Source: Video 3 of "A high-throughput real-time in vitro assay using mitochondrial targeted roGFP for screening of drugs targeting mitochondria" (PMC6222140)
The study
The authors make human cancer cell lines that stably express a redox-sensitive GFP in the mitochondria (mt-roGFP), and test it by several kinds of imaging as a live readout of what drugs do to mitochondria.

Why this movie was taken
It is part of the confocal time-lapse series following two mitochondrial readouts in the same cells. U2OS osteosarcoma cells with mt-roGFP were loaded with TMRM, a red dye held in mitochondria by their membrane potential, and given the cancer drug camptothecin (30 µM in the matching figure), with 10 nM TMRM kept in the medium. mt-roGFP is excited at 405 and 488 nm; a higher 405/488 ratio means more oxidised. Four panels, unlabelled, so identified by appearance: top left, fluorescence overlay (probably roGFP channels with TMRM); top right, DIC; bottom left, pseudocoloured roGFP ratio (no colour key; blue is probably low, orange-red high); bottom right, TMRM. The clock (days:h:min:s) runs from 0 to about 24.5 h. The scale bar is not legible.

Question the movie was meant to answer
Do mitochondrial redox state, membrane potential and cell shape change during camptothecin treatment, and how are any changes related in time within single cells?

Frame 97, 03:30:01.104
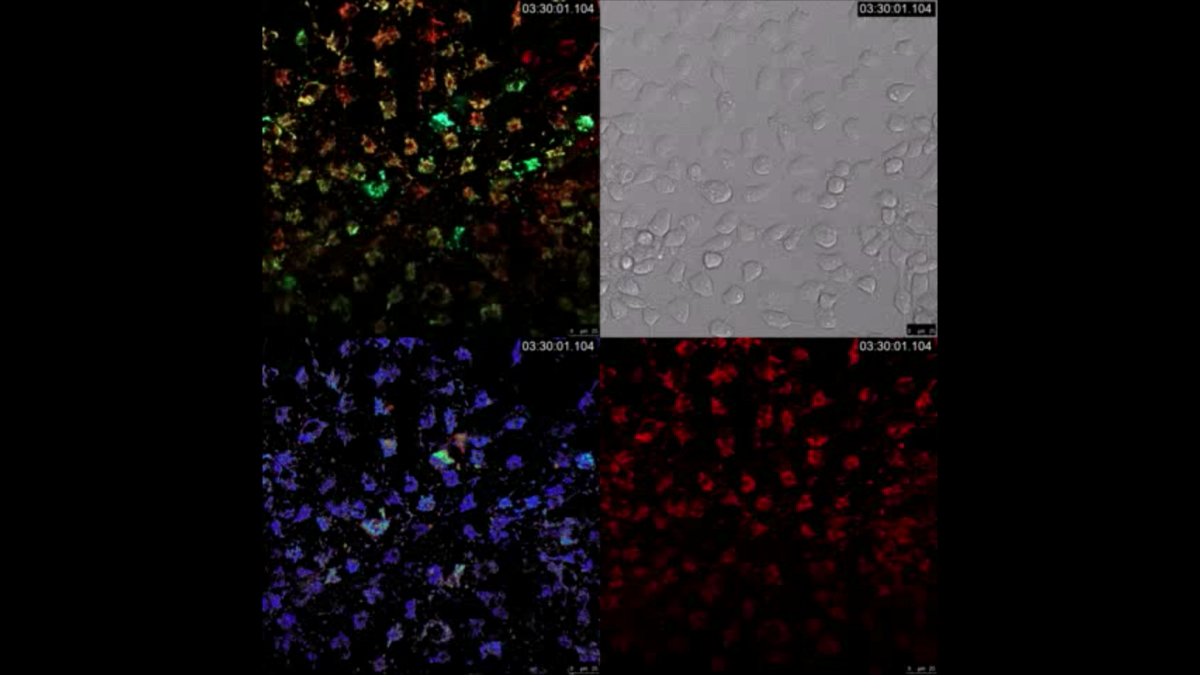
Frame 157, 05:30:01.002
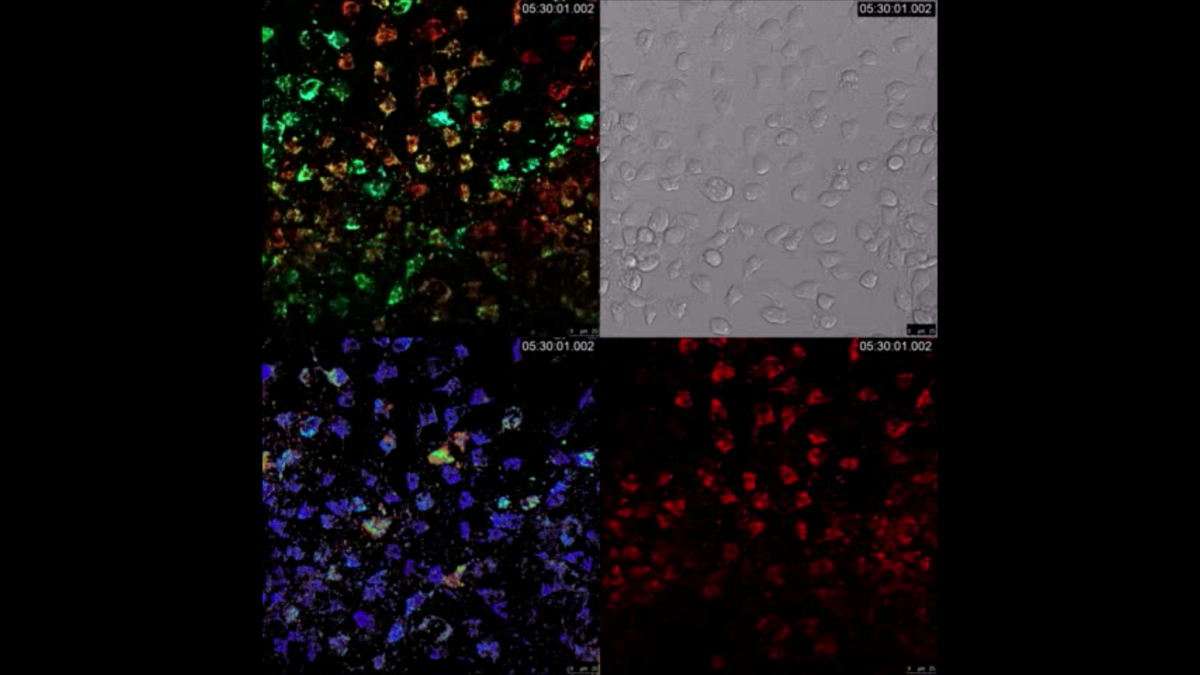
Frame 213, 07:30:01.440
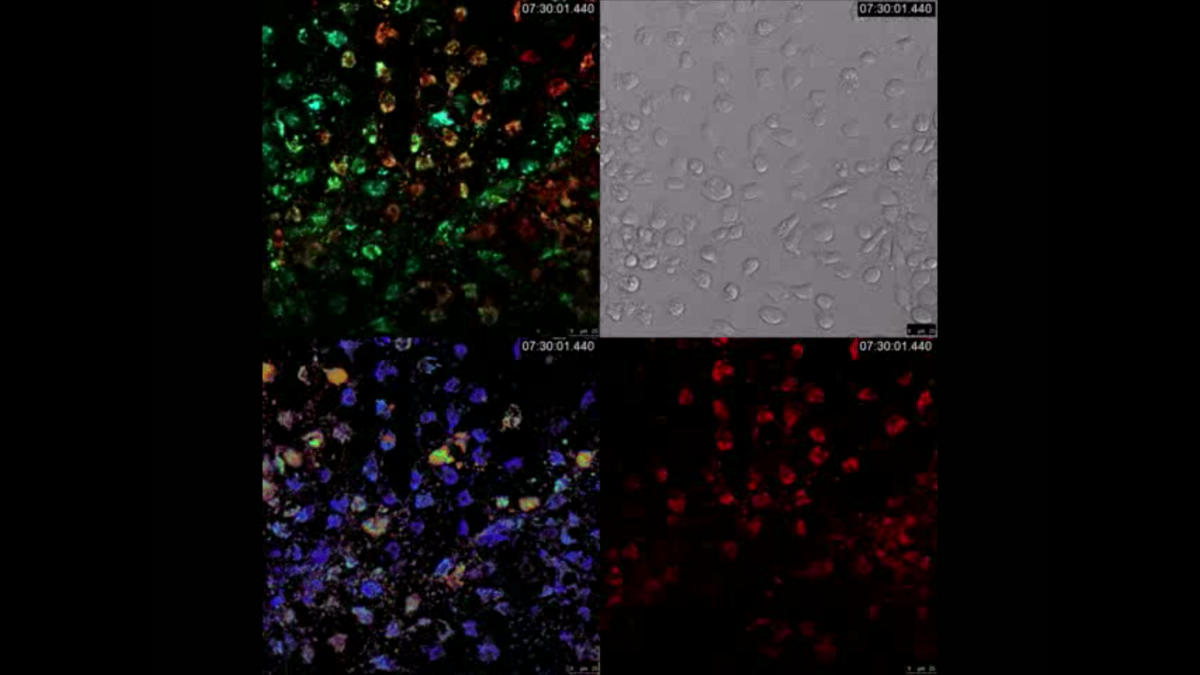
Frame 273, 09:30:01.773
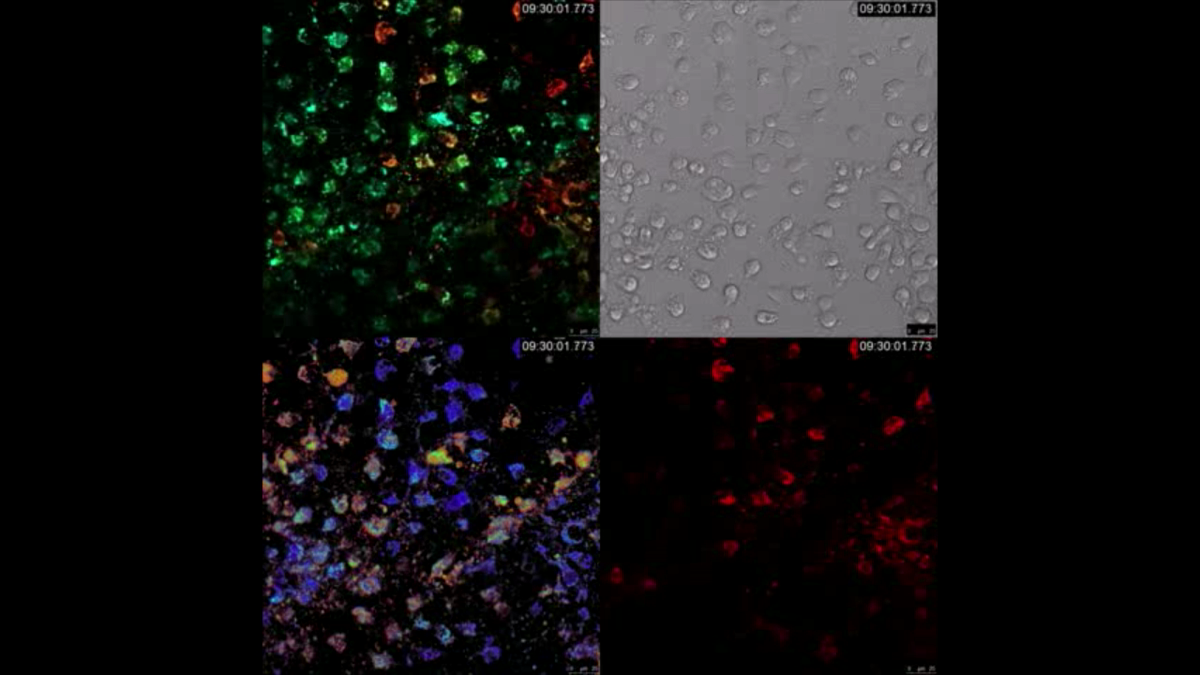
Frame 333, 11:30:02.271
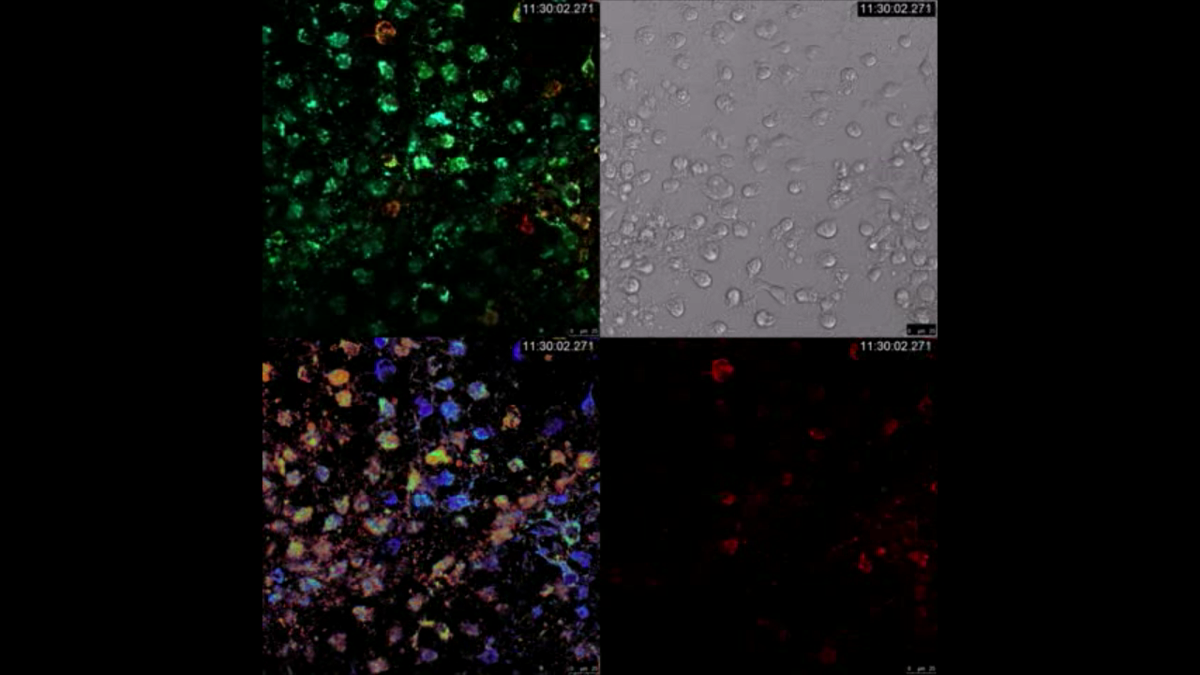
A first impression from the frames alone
Long-lived depolarised-but-reduced state: TMRM is lost abruptly, but matrix oxidation waits 0.5-3 h and then climbs slowly. Frames: TMRM often disappears within one half-hour interval. The roGFP ratio stays low, usually for 1-2 h, then rises over hours. The upper and central-lower cells are far apart, yet both stay low to about 13.5 h and start rising near 14 h. The spindle pair needed about 3 h and 2 h. Established: the proton gradient helps transhydrogenase make NADPH, so losing it can oxidise the matrix. In the companion ionophore movies the ratio rises within about 12-24 minutes. Inference: drug-treated cells may keep a gradient below TMRM detection (for example by ATP synthase reversal), use other NADPH sources, or produce little oxidant once respiration fails. The lag may measure each cell's reducing reserve and could be a phenotype of its own, separating drug-induced depolarisation from uncoupling.

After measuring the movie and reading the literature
Mitochondria lose voltage first, then oxidise over hours
In 50 of 52 camptothecin-treated cancer cells the mitochondrial voltage dye fell to half before the redox sensor's displayed colour shifted, typically by 1-2 hours, but part of that gap comes from the colour scale and from brightening of the sensor, so a truly unoxidised waiting period is not established.

What cannot be tested comes first. A truly reduced waiting state needs raw 405 and 488 intensities, a TMRM-free control and a DTT/peroxide calibration. The movie offers a display-scaled overlay, a pseudocolour without a key, and 30-minute steps.

Camptothecin-treated U2OS cells lose TMRM one by one over about 4-15 h. I aligned 52 selected cells to their own TMRM half-loss. By pseudocolour, 50 of 52 oxidise afterwards; 44 of 52 lie at 1-2 h, and half-rise is at a median 2.67 h. The coupling is cell-specific: lag SD is 0.71 h, against 3.43 h when cells are shuffled. So the order is real.

The stronger claim, that cells are depolarised yet fully reduced, is undecided. TMRM does not vanish at once: about 15% remains just before visible oxidation. Both roGFP channels brighten as TMRM leaves and B/G dips, so the pre-loss level is a poor baseline. Measured from its own post-loss minimum, the ratio has risen by 1 h in 35 of 52 cells. The two highlighted cells pass their earlier colour at about 13.0 and 13.5 h, some 1 h after half-loss, not near 14 h.

Evidence the other way is substantial. Seventeen of 52 cells show no such rise until 1.5-2.5 h; by hue, 19 of 34 bright cells start after 1 h; four of eight printed cells are flat at 1 h. A real lag in a subset is therefore not excluded.

Faster imaging of the same drug (video 5, one cell) shows B/G rising within about 5-10 min and climbing to the end, while its colour index takes about 40 min to regain baseline. That cell shrinks at the same moment, and green clipping was not checked. The authors' own trace, Fig. 4E, also rises at the end of the TMRM fall. With CCCP or valinomycin the ratio is low at 6 min and raised at 12 min in all nine tiles of each movie.

The best reading is early, slow oxidation partly hidden by the display. The slow climb under camptothecin is seen; its cause is not. Quenching by TMRM, rounding or a 405 offset could produce the dip, and residual potential, ATP synthase reversal and NADPH reserve are untested.

The paper already states that potential loss precedes redox change. It calls the camptothecin change immediate and the ionophore change not; these movies show camptothecin slower. Per-cell delays were not found in the text or Fig. 4. Supplementary figure images were not seen. Searches found nothing closer.

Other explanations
1. A real depolarised-but-reduced period of about 1-2 h in a subset of cells (about 30%). For: 17 of 52, 19 of 34 and 4 of 8 cells above; tight cell-locked lag. Against: not seen in the one fast-imaged camptothecin cell or Fig. 4E; ratio baseline shifts at dye loss. Residual gradient, ATP synthase reversal and NADPH reserve all untested.
2. Oxidation follows final loss of residual potential (about 10%). For: the 10% TMRM level and 25% oxidation coincide in median (0.17 h). Against: scatter is larger around the 10% level (SD 1.24 h) than around t50 (0.66 h), and lag does not track tail length (rho -0.14). Low TMRM levels are background-sensitive.
3. Wholly artefact: focus, rounding, bleed-through, compression (about 5%). Against: asynchronous cells, shuffle control, area change at most 1.15x, same order in 3 other movies. Bleed-through and bleaching could not be tested directly.
4. Slow probe. Raised by the paper; unlikely to explain hours since the same probe shifts within 12 min in videos 8/9.

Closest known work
Nearest: PMC6222140, the source paper (opened): same movie, states the order and shows one fast trace. Left as new: only the per-cell delay distribution (52 cells, one field) and the rate contrast with its wording.
PMC3621898 (opened, passages): zerumbone, TMRM loss then caspase activation 5-15 min later; same event-order approach, no matrix redox sensor.
PMC5520905 (opened, passages): HeLa, staurosporine, cytochrome c release with further TMRM loss and partial recovery after an addition; no redox sensor.
PMC11519816, PMC5552129: abstracts only, not opened.
Seven searches gave nothing closer; titles and abstracts of open papers only.

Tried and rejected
Red-minus-blue index as sole readout: dips as violet turns blue, responds late. Overlay B/G as a clean ratio: shifted by brightness and display scaling. Per-cell hue onset: scattered, two outliers, and 19 of 34 later than 1 h. First video 5 region included its label; redone masked. Video 4 patches too coarse. Video 9 first run failed for memory, redone. Lag against pre-loss TMRM (rho -0.16), t50 (rho -0.23, p 0.10) and TMRM tail (rho -0.14): no relation. Videos 1, 2, 6, 7 not opened; no untreated control movie listed.

